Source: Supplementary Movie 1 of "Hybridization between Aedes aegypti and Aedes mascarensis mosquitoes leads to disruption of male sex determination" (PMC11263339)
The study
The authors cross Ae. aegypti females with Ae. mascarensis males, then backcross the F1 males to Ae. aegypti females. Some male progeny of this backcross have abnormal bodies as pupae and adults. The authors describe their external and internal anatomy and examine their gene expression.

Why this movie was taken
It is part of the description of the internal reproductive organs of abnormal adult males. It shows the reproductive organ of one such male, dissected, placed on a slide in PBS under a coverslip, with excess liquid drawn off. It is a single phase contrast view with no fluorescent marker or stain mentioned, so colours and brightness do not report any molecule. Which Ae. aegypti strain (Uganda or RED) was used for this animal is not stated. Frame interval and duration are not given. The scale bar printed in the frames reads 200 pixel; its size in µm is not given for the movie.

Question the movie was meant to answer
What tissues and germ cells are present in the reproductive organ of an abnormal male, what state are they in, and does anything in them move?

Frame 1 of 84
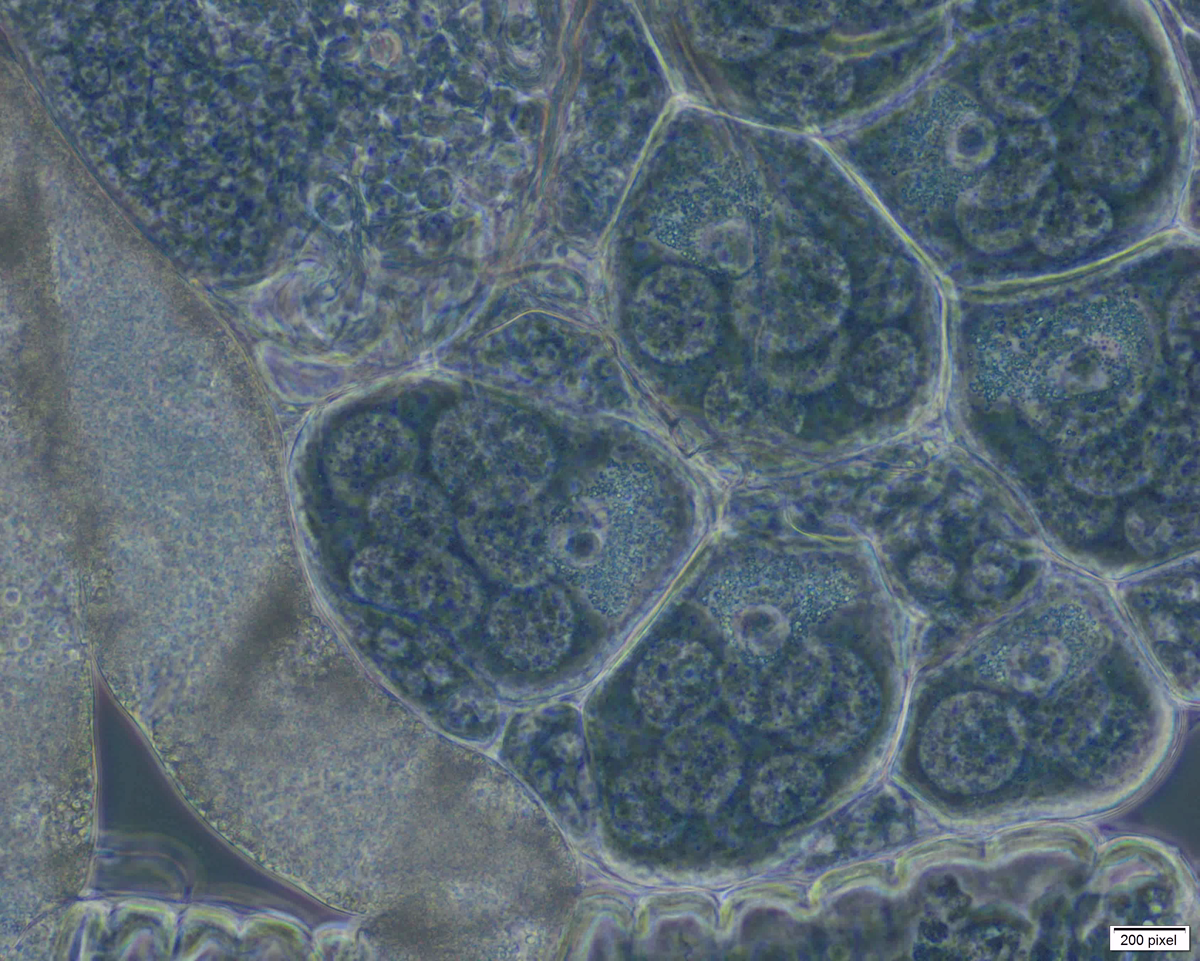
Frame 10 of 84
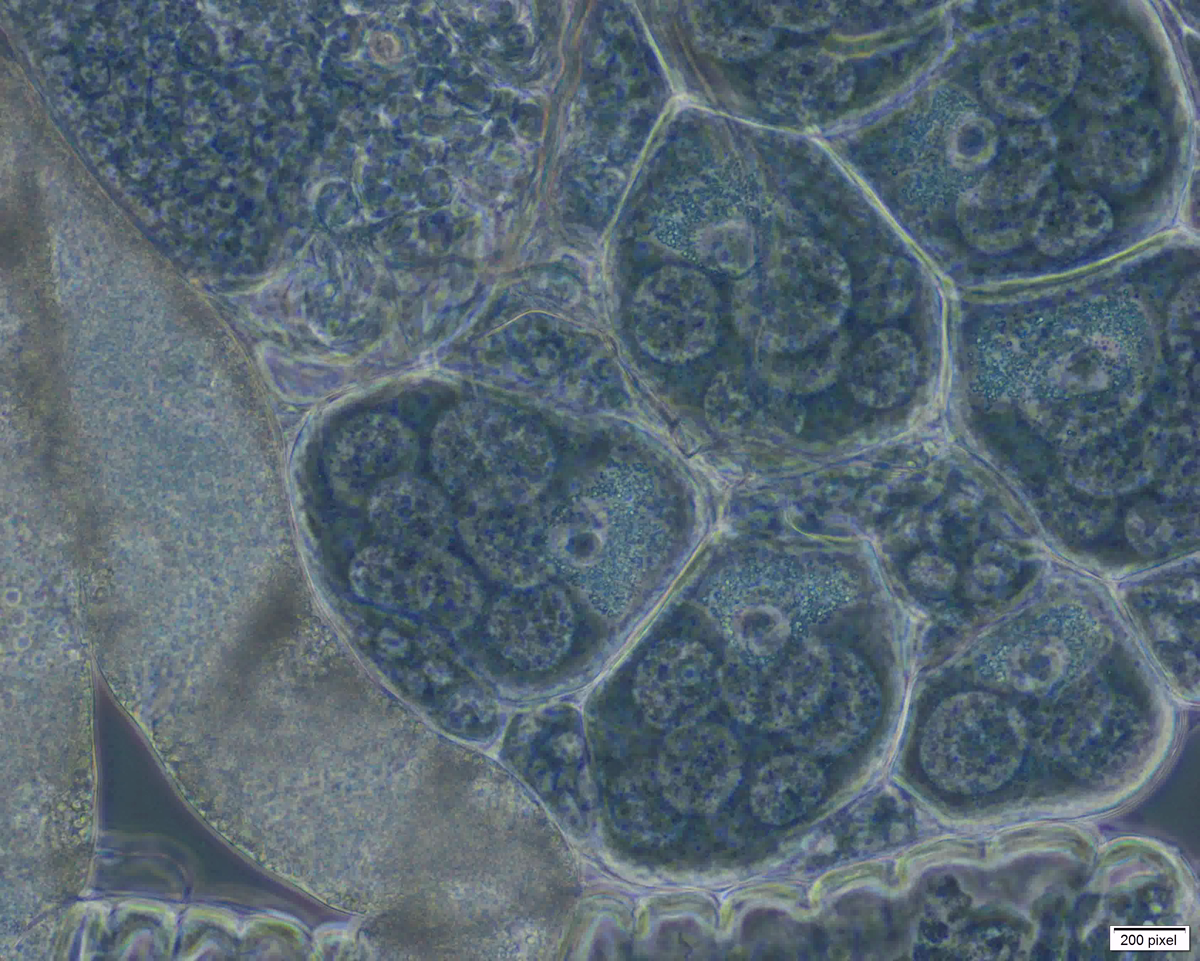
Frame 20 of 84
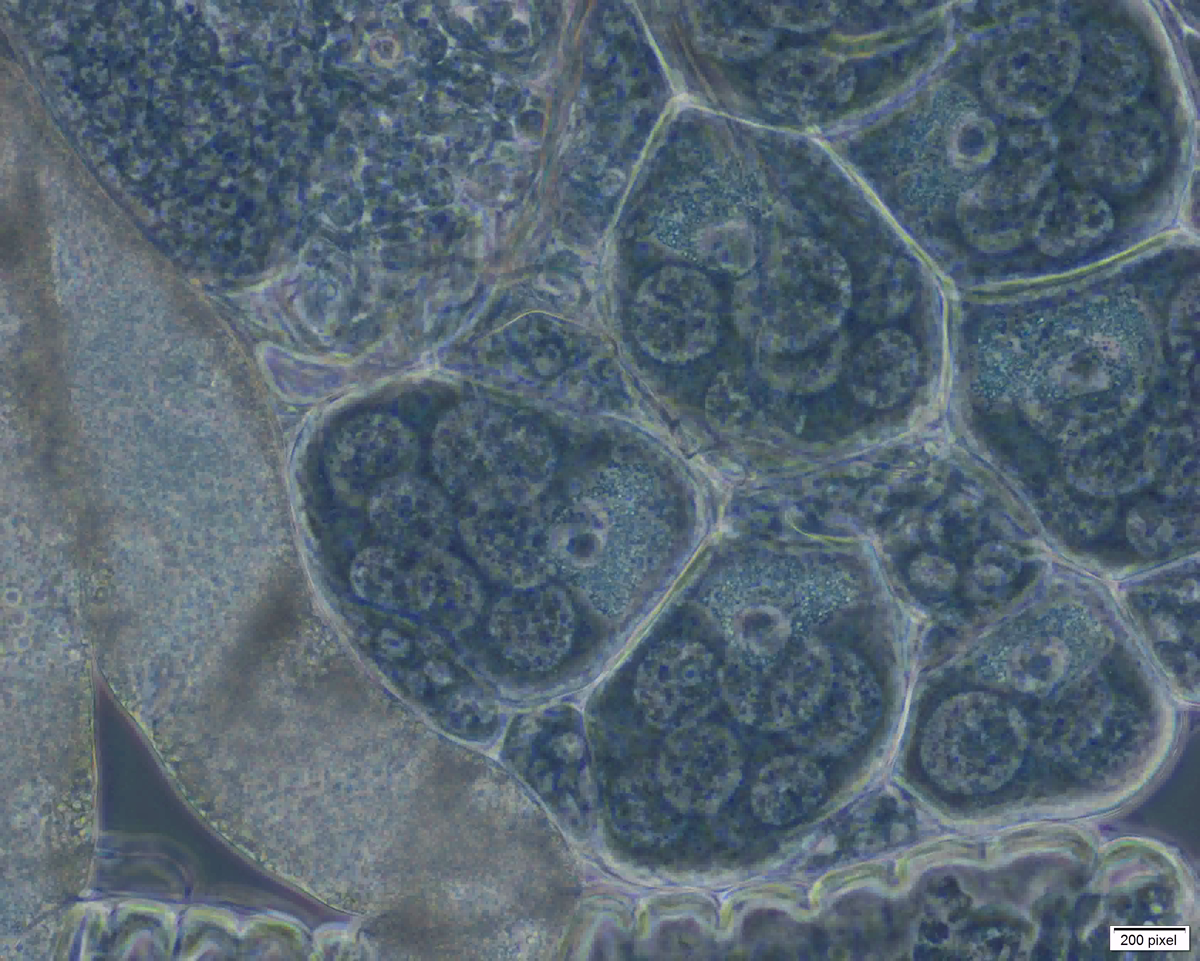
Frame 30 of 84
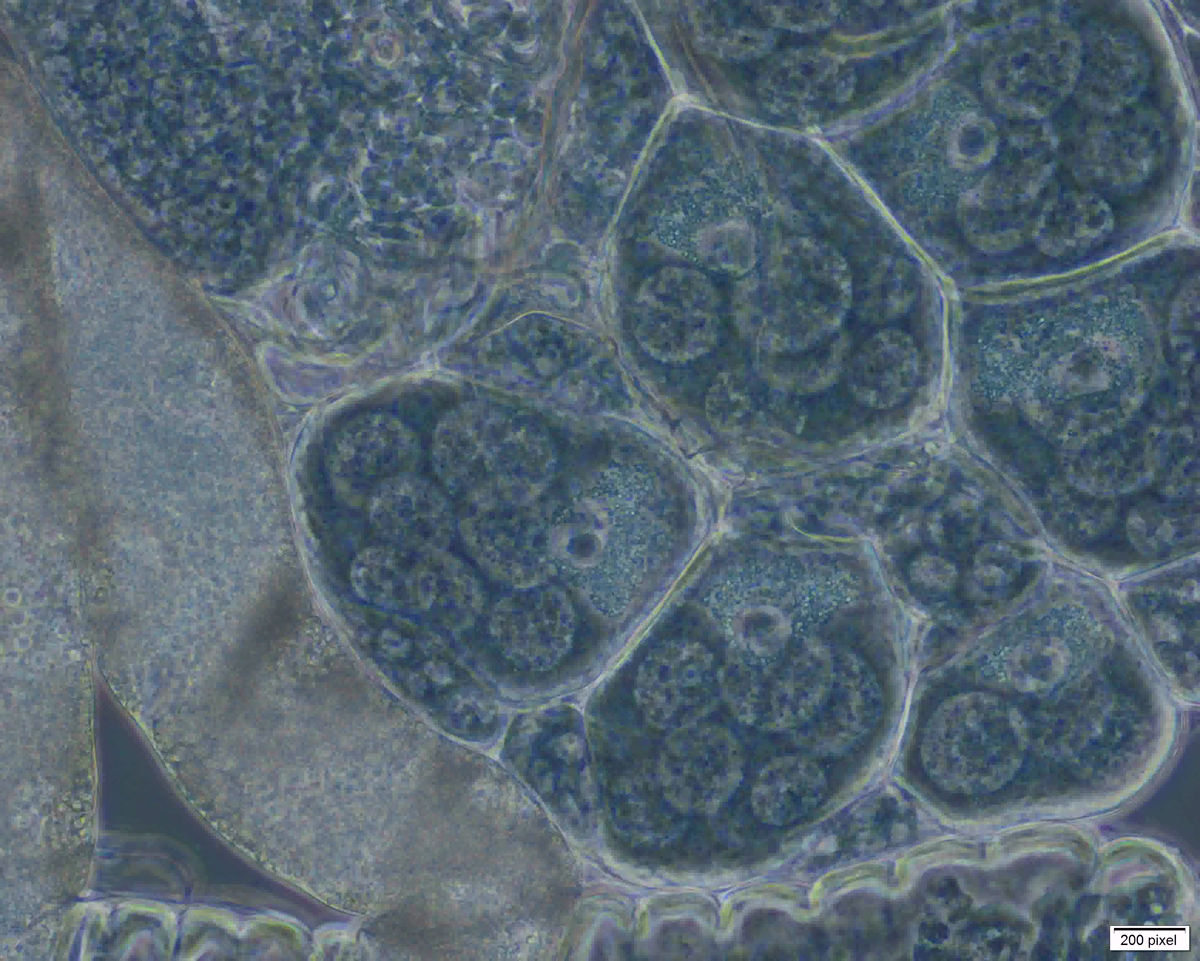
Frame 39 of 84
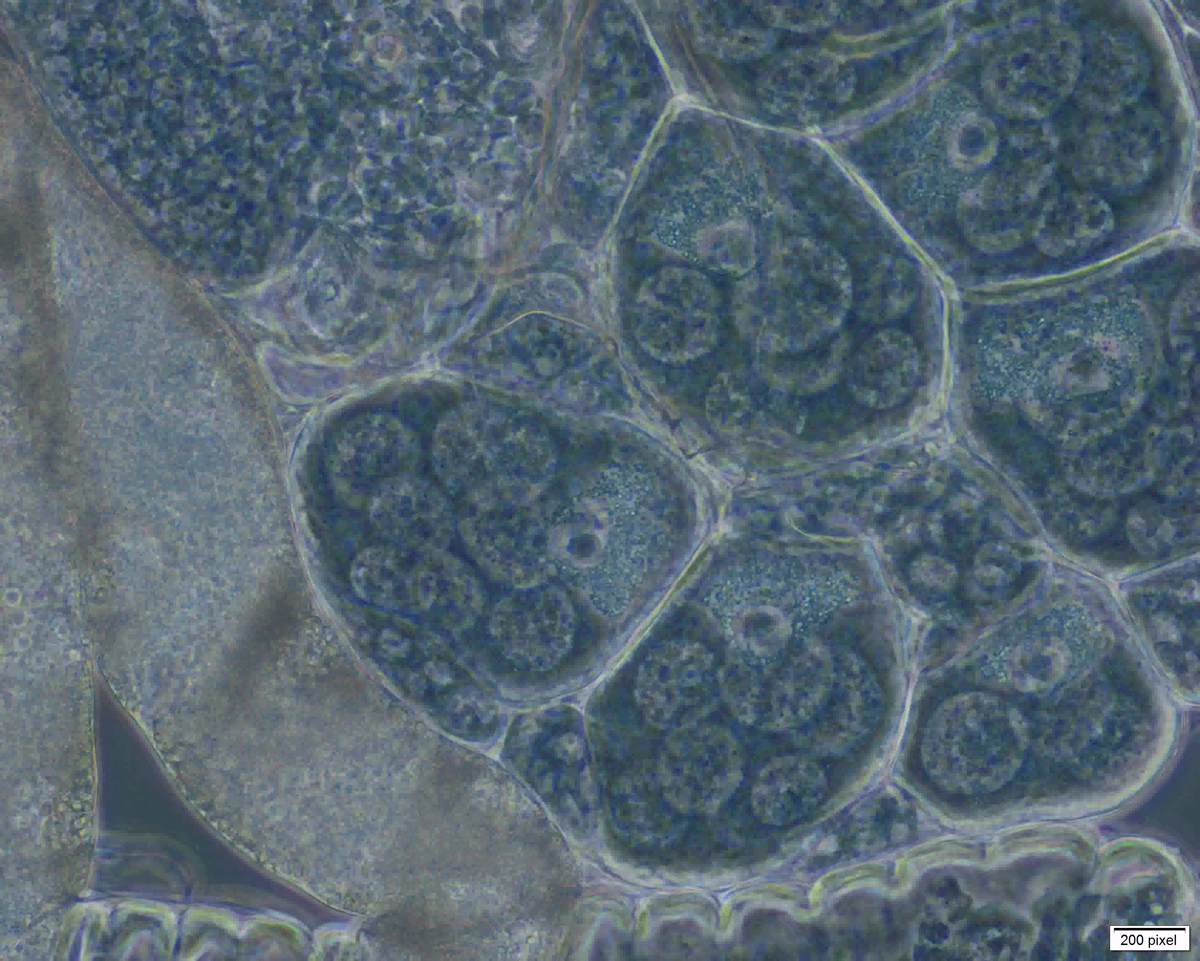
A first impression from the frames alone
Moving fibres wrap rounded cells instead of lying as a straight bundle. Frames: curved strands form arcs around and beneath rounded cells, and are redrawn into fans, short bands and oblique strokes. Established: in normal insect testes tails elongate in parallel inside a cyst, and vigorous motility generally follows individualization and release. Inference: tails may be active while still inside a cyst or wrapped round a support cell, that is, premature or failed release. Sperm freed by dissection and trapped between cells is a simpler alternative.

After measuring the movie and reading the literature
Coiled moving sperm in mixed-sex mosquito gonad
In one hybrid mosquito's mixed ovary-testis, long sperm move in three small pockets and circle round a centre in one of them, but the same paper shows sperm coiled in whorls in a normal-looking testis, so the curving does not show that sperm release has failed.

The tests that would decide the proposed cause, labels for cyst cells, nuclei and individualization and a matched movie of a normal testis, do not exist for this material. What follows concerns one animal in one movie.

Seen: motion is real in three of three pockets at the border of the testis-like lobe, about ten times or more that in neighbouring testis cells or ovarioles, with drift under 3 px. The file is heavily compressed; every tenth frame is a refresh and some frames repeat, so part of the redrawing is artefact, but frames 12-19 move between refreshes.

The wrapping is only partly confirmed. In pocket A strands circle a centre in 9 of 9 sampled frames, above every one of 60 equally fitted regions of static testis cells (0.32-0.67 against a maximum of 0.30). Pocket C is borderline. In pocket B, where arcs appear under round cells, the average does not beat chance, and the arcs are transient. Local orientation there turns by about 30 degrees between refreshes against 4-5 in static tissue. Against a stronger reading, A's centre is not a resolved cell, the round cell above A is not encircled, no pocket shows steady rotation, and cell tracking in B is too poor to show that strands push cells.

The interpretation is not supported. It assumed straight bundles unless release fails. Ae. aegypti sperm average 335 um, and pocket A is about 40 um across by the source scale bar. In Drosophila, individualised sperm normally coil inside the cyst before release. The one Class 1 squash in the source's Fig. 2a, from a class described as having testes identical to normal, has two whorls of curved strands. It is a still, and from an animal that emerged from an abnormal pupa, so it shows that coiling occurs without visible testis abnormality, not that normal sperm move while coiled.

Best account, about 80% and inferred: mature motile sperm confined in narrow spaces of a coverslip preparation. A may be a coiled cyst; B and C look more like loose sperm. Failed release is not excluded.

The authors already report motile sperm here: Supp. Fig. 2b points to pocket A, and 2c shows sperm leaving a crushed testis. Other Fig. 2a classes and Supp. Fig. 3 add nothing on wrapping. Premature release after cyst-junction loss is known in Drosophila. What remains new is a small description. A useful follow-up is uncompressed imaging of gently handled normal and intersex gonads with cyst-cell and nuclear labels.

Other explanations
1) Sperm freed by dissection or coverslip pressure and trapped between cells. For: PBS, coverslip, liquid wicked off; B's arcs are transient; motion also in C across the sheath; loose sperm leave a crushed piece. Against: the lobe outline looks unbroken here; pushing of cells not proved. ~50% for B and C; compatible with the best explanation.
2) Mature cyst with coiled sperm moving inside. For: A circles in 9 of 9 sampled frames and resembles Class 1 whorls. Against: no wall resolved, no rotation measured, A nearly joins B through weak motion. ~45% for A.
3) Premature or failed release, or sperm wrapped on a support cell (first reader). For: Class 2 testes lack clear cyst layers; cyst-junction loss frees sperm in the Drosophila testis. Against: straight-bundle premise contradicted by the Class 1 squash; A's centre is not a resolved cell; nothing reports individualization. ~12%, not excluded.
4) Beating somatic tissue, drift or compression alone. Against: static controls, small drift, motion between refreshes. <3%; compression does inflate the refresh frames.

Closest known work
Nearest: PMC11263339 (source; passages and figures opened). Same field, same motile sperm; coiled whorls in Fig. 2a Class 1. Left as new: only the description of three pockets and the circling in A.
PMC12217529 (passages opened): Ae. aegypti sperm 335 um, cysts enclosed by cystic cells, sperm and rounded cytoplasmic bodies together in the deferent-duct goblet. No motility.
PMC2683793 (passages opened): Drosophila sperm coil inside the cyst before release; disruption causes premature release.
PMC6398457 (passages opened): loss of cyst junctions gives free heads and improperly coiled tails in the testis, with the markers missing here.
PMC8689351 (passages opened): live-imaging protocol for coiling and release in Drosophila.
PMC6898104 (passages opened): Ae. aegypti sperm mostly inactive in the seminal vesicle; testis not tested.
No hit in my searches showed live sperm in an intact mosquito testis; other papers outside open access may.

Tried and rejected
Rotation as a sign of an intact cyst: tangential flow near zero (A -0.03+/-0.08, B -0.08+/-0.23, C -0.01+/-0.07 px/frame), though compression limits this test. Pocket outline as cyst wall: A, B and C stay separate at threshold 0.8, but A and B nearly meet at y 105-170. Round-cell tracks: too poor in B; the pink-ring track jumped about 20 px and was discarded. Unfitted circling index: weak, replaced by a fitted one with an equally fitted null. My earlier draft said 5 of 9 frames for A (one was a tie at 0.25) and 'confirmed' for all pockets; both are narrowed here. Beat frequency: frames repeat and interval unknown. Several searches returned mainly mammalian sperm papers.

